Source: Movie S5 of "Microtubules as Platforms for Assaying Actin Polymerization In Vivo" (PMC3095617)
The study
The authors attach candidate actin-assembly proteins, or pieces of them, to a microtubule-binding domain (MBD, from human MAP4), express these fusions in cultured cells, and look at actin and its regulators in living and fixed cells.

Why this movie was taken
It tests a shortened piece of N-WASP. The full C-terminal piece, VVCA, has two actin-monomer-binding WH2 domains (VV) plus a connector and acidic region (CA) that binds the Arp2/3 complex. Here only VV is fused to MBD. A live B16-F1 mouse melanoma cell co-expresses EGFP-tagged MBD-VV (left panel, labelled MBD-VV) and mCherry-actin (right panel, labelled actin). Both panels show the same cell in greyscale by epifluorescence; cells were plated on laminin and kept at 37°C. There are 40 frames; the clock has no number in the first frame and reads 390 s in the last, so about 10 s per frame if it starts at zero. Scale bar 10 µm.

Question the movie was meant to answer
How does the distribution of actin compare with that of MBD-VV over time?

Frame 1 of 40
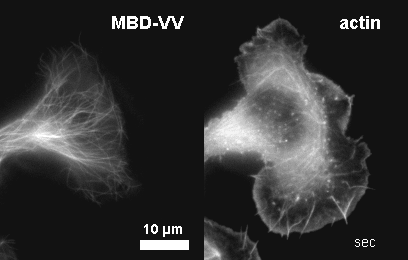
This melanoma cell runs two filament systems side by side. Microtubules fan from a dense focus beside the nucleus, probably the organising centre, and actin drives the edge. In B16-F1 cells generally, Arp2/3, activated mainly by WAVE, nucleates branched filaments that push lamellipodia outward (PMC9511706), while parallel bundles form microspikes. N-WASP's VVCA can activate Arp2/3 because its WH2 domains deliver actin monomers and its CA region binds the complex. MBD-VV keeps only the WH2 domains and anchors them to microtubules, so the experiment asks whether monomer binding alone can recruit actin there, or even seed filaments, without direct Arp2/3 engagement.

At the start, MBD-VV decorates individual curved microtubules, so the anchor works. Actin shows no comparable array, although fine streaks in the cell body, some over the nucleus, run roughly along the fan. Actin forms broad, thin lamellipodia with bright rims, microspikes crossing the lower one, arcs and bundles around the nucleus, and scattered puncta of unknown identity. Most microtubules end near the inner actin arcs, behind the lamellipodia. The cell therefore retains an apparently normal protrusive actin network. The strong diffuse actin signal in the thick cell body could hide weak recruitment to microtubules, so the thinner regions offer the clearer test, and one frame cannot show dynamics.

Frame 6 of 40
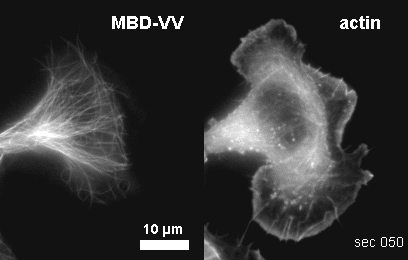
The two filament systems are each remodelling, largely along separate paths. The cell keeps pushing its edge: the upper lamellipodium's ragged side fills out into a smoother rim, the side lobe advances, and the lower lobe extends slightly while its outer flank pulls back. The V-shaped microspike collapses into one bent bundle, consistent with actin bundles merging as they sweep sideways. MBD-VV therefore has not stopped actin turnover at the edge.

Meanwhile, microtubules entering the lower lobe curl into small loops near their tips. Probably they grow or slide against rearward-flowing actin and buckle, though stiffening or crosslinking by MBD could contribute. Actin forms no corresponding loops, the clearest mismatch so far. Mobile actin puncta gather at that lobe's base, near microtubule ends, but do not trace them.

The fine actin streaks in the thick body, including those over the nucleus, still run roughly along the microtubule fan and could be weak recruitment or ordinary bundles.

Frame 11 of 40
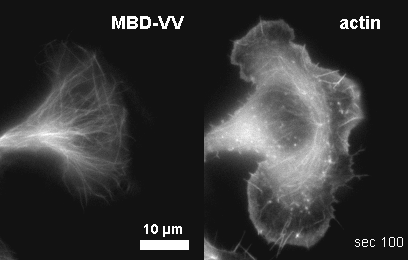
The cell is redistributing protrusion between its lobes, through actin assembly that still does not copy the microtubules. Over 50 s the side lobe broadens, advancing roughly 1 to 2 µm, while the lower lobe pushes slightly downward and its outer flank withdraws about 3 µm, leaving thin spikes that are probably retraction fibres. In the side lobe, short microspikes give way to long, crossed bundles lying inside the edge, and a late bundle runs inward from a newly pointed corner. Lateral sweeping and rearward flow of lamellipodial actin would explain this folding. Actin puncta also gather there, without an MBD-VV counterpart.

Several microtubule loops in the lower lobe drop from view at 60 s, but all MBD-VV filaments blur in that same frame, so a focus shift explains this better than microtubules straightening. One loop near the lobe's outer side persists throughout, still without an actin copy. The actin streaks at the base of that lobe curve across much of the microtubule fan, which favours ordinary contractile bundles over MBD-VV recruitment; the finer streaks over the nucleus remain ambiguous.

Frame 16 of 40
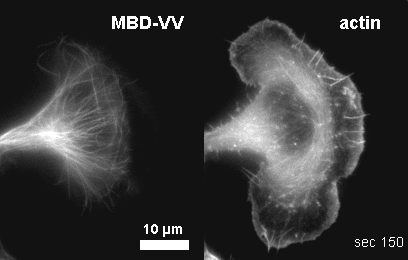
The cell is shifting from ragged, local protrusion to a broad, nearly continuous front, probably because branched actin assembly is spreading laterally along the edge. Lamellipodial actin fills the gap between the upper and side lobes, while the side lobe extends downward and its concave flank advances about 3 µm. The lower lobe's outer flank reverses its earlier withdrawal and overtakes its thin spikes, leaving a sharp cleft. In the side lobe, short bundles now point outward like microspikes. A dense actin patch at its front peaks by 120 s, then breaks up and lags behind the advancing edge, as expected if a ruffle folds back.

MBD-VV shows no matching patch or advancing rim; its microtubules remain mostly behind the new lamellipodium, and one in the upper lobe bows into a wide loop without an actin copy. A short MBD-VV segment appears to lie along one side-lobe actin bundle, but neighbouring bundles lack one, so alignment or guidance is likelier than general actin recruitment.

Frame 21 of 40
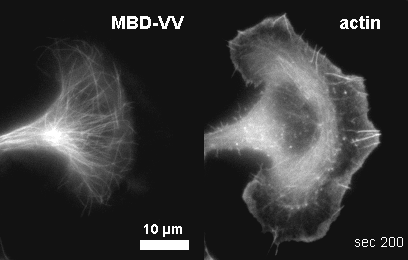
The cell now concentrates protrusion in the side lobe, where spaced microspikes drift together and end in one pointed tip about 3 µm further out than at 150 s. Continued filament growth at the microspike tips, with lateral drift within the branched network, probably explains this convergence. Branched actin assembly also fills the cleft beside the lower lobe, making the front almost continuous. That lobe is shifting: its rear-facing flank bulges near its base while its far edge pulls back, leaving a thin spike. The dense side-lobe patch has dispersed by about 170 s, fitting a transient ruffle.

MBD-VV follows none of this actin reorganisation. Its microtubules advance about 1 µm in the side lobe, as the nucleus and the microtubule focus move forward by a similar distance, so the cell body is probably carrying the array along. They stop well short of the new tip, with no filament on the clustered microspikes. The short MBD-VV segment noted earlier is gone by 180 s while actin bundles there persist and brighten; its loss within about 10 s would fit microtubule shrinkage, so any association was brief or coincidental. So far, the anchored WH2 domains show no clear recruitment of actin to microtubules, though weak recruitment in the thick body remains untested.

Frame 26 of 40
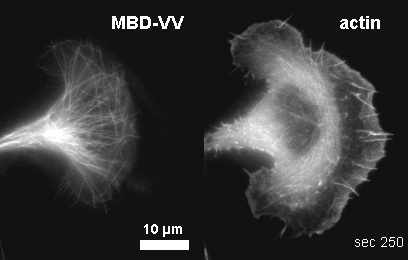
The cell now broadens its leading side: branched actin assembly probably catches up on both flanks of the pointed tip, turning the angular side lobe into a convex front. In 50 s the lower flank advances about 3 µm and the upper flank 1 to 2 µm, more near the upper lobe, and from about 230 s several new microspikes appear along the lower flank, each ending in a small point. These may form as lamellipodial filaments gather into bundles. The older central microspikes extend past the edge. Meanwhile the lower lobe withdraws its rear-facing flank and far edge, so protrusion continues to shift toward the front.

MBD-VV remains on microtubules, which bend and reorganise but advance only slightly, most ending roughly 9 µm behind the front. Ahead of them lie two faint, hazy MBD-VV patches, present since early in the movie and drifting outward with the array. One overlaps the lowest new microspikes but resolves into no filament, so it gives no clear evidence for recruitment. Over the nucleus, a thin actin bundle becomes clearer, converging on a spot at the nuclear margin. It appears to slope across the microtubule fan, favouring an ordinary bundle over recruitment by WH2 domains. Puncta in the side lobe fade, through disassembly or defocus.

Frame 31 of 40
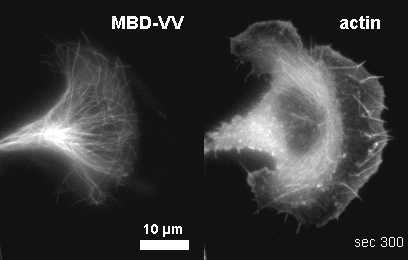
The cell is completing its turn toward one broad front: branched actin assembly at the shoulder above the old tip probably now outpaces the tip. The shoulder advances about 2 µm while the tip stalls, rounding the side lobe. Microspikes tilt, kink and pile into bright nodes just inside the edge, as expected if rearward flow and lateral drift buckle bundles faster than they realign. The lower lobe withdraws its far edge about 2 µm, and from about 270 s a straight actin bundle sharpens at its base, perhaps under contractile tension. That bundle cuts across the microtubules there, which curl near their tips without an actin copy, while upper-lobe microtubules extend slightly.

From about 280 s, the outer end of the long hazy MBD-VV streak sharpens into a thin segment, probably a single microtubule, about 3 µm behind the edge and roughly along a diagonal actin bundle. Because that bundle existed before and similar bundles lack MBD-VV, guidance or coincidence seems likelier than WH2-driven assembly.

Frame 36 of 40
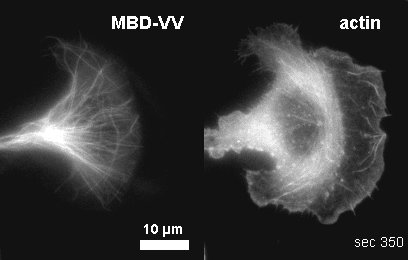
The cell's front slows and changes shape: branched assembly probably still pushes out the upper corner of the shoulder by about 3 µm and the lower flank by about 2 µm, while the edge between them hardly moves, and the old tip's protruding microspike is largely absorbed. Behind the edge, microspikes have tipped into long, curved bundles, several converging on that tip, consistent with lateral drift and rearward flow while their outer ends stay held together. The upper lobe loses its bright rim and withdraws its outer corner about 2 µm, leaving a spiky margin, while the tail's blebbed sides spread into small sheets.

Microtubules in the lower lobe straighten and those facing the front advance only about 0.5 µm, and MBD-VV lines none of the curved actin bundles. The sharp segment near the edge disappears at 310 s, but both channels shift focus in that frame and the hazy streak behind it persists, so its loss says little about recruitment. By about 350 s, actin puncta stand out over the nucleus, perhaps dorsal structures brought into focus; they do not trace the microtubules.

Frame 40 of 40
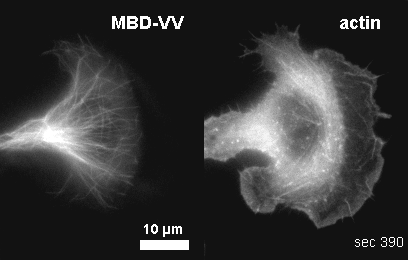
The cell's broad front now loses ground in its upper half, so protrusion is switching back to local patches. From the shoulder down to the old tip, the edge withdraws about 2 µm and becomes concave, leaving a spike beyond it that is probably a retraction fibre. Retraction or rearward flow outpacing assembly would explain this, while the curved bundles behind the edge shorten and fade. The upper lobe keeps shrinking behind thin spikes. The lower lobe's rear-facing flank spreads about 1 to 2 µm into a rounded lamellipodium as the margin beside it draws in to a notch, and the tail's blebbed sides smooth into sheets.

Microtubules bend into the spreading lower lobe, but actin there shows no matching curved filaments. Actin puncta gather along the nucleus's front margin without tracing MBD-VV.

Over 390 s, MBD-VV and actin remodel largely independently. Microtubule-anchored WH2 domains therefore recruit no detectable actin network in the thin regions, consistent with a need for CA and Arp2/3. Weak monomer binding, or recruitment hidden in the thick body, remains possible, and this movie contains no VVCA comparison.

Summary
This melanoma cell moves its edge with an actin network while microtubules, marked by MBD-VV, fan from a focus beside the nucleus. At 0 s, separate actin-rich lobes carry microspikes. By about 150 s, lamellipodial actin fills the gap between the upper and side lobes; by 200 s, the front is almost continuous and microspikes converge on a pointed tip. The tip's flanks then catch up, and by 300 s the side lobe is a broad, rounded front, up to about 9 µm ahead of the original concave margin. Branched assembly probably drives this advance, while lateral drift and rearward flow fold microspikes into bundles. By 390 s, the upper front has retracted, the upper lobe has shrunk behind spikes and the lower lobe has spread locally. Microtubules bend and reorganise throughout, but their front advances only about 3 µm, largely as the cell body moves forward, and most stay behind the lamellipodium. MBD-VV therefore anchors stably without preventing normal-looking edge dynamics.

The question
Actin and MBD-VV have largely different distributions throughout. MBD-VV lines microtubules, whereas actin fills lamellipodia, microspikes, perinuclear bundles and puncta. At 50 s, looped microtubules have no actin copies; at 200 and 300 s, microspike clusters have no matching MBD-VV array; at 390 s, microtubules entering the lower lobe still lack matching actin. Brief alignments near single bundles were not general.

The fine textures do agree weakly (correlation about 0.2, against 0.9 in the companion MBD-VVCA movie and below 0.1 to about 0.1 with MBD alone). A similarly faint match (about 0.25) appears between MBD-VV and the Arp2/3 subunit p16B in another companion movie, so signal crossover between channels or shared cell thickness may explain it; weak monomer binding is not excluded. The movie thus answers clearly against a VVCA-like actin coat, but only partly for weak recruitment, especially in the bright, thick body. The result is consistent with WH2 domains needing CA to build actin on microtubules, though these are single cells and this movie has no Arp2/3 marker.

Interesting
1. The microtubule front matches the outer border of the dense actin band to within about 0.2 µm at the middle of the front, and both advance a little over 3 µm (0, 200, 300, 390 s). Actin arcs may restrain microtubules, or both may follow cell thickness as the body moves. The match is fairly sure, the cause is not. Inhibit myosin II and track tips with EB3, measuring thickness and comparing cells expressing only a plus-end marker.

2. The MBD-VV focus moves forward about 2.5 µm by 300 s, alongside a nuclear advance of about 2 µm, then slips back about 0.7 µm by 390 s while the nucleus stays. The organising centre may be pulled forward with the cell body and loosen from the nucleus as the upper front retracts. The advance is fairly sure; the slip is less so, because the focus is saturated and the focal plane shifts at 310 s. Image a centrosome marker and the nucleus in confocal stacks, with and without dynein or myosin II inhibition.

3. The tail is scalloped by blebs at 300 s, but by 390 s is smoother and broader. It may switch from contractile blebbing to sheet-like protrusion while the front retracts. The shape change is moderately sure, since it continues after the focus shift at 310 s; the mechanism is speculative. Track membrane, myosin II and Arp2/3 markers at both ends, then inhibit ROCK or Arp2/3.

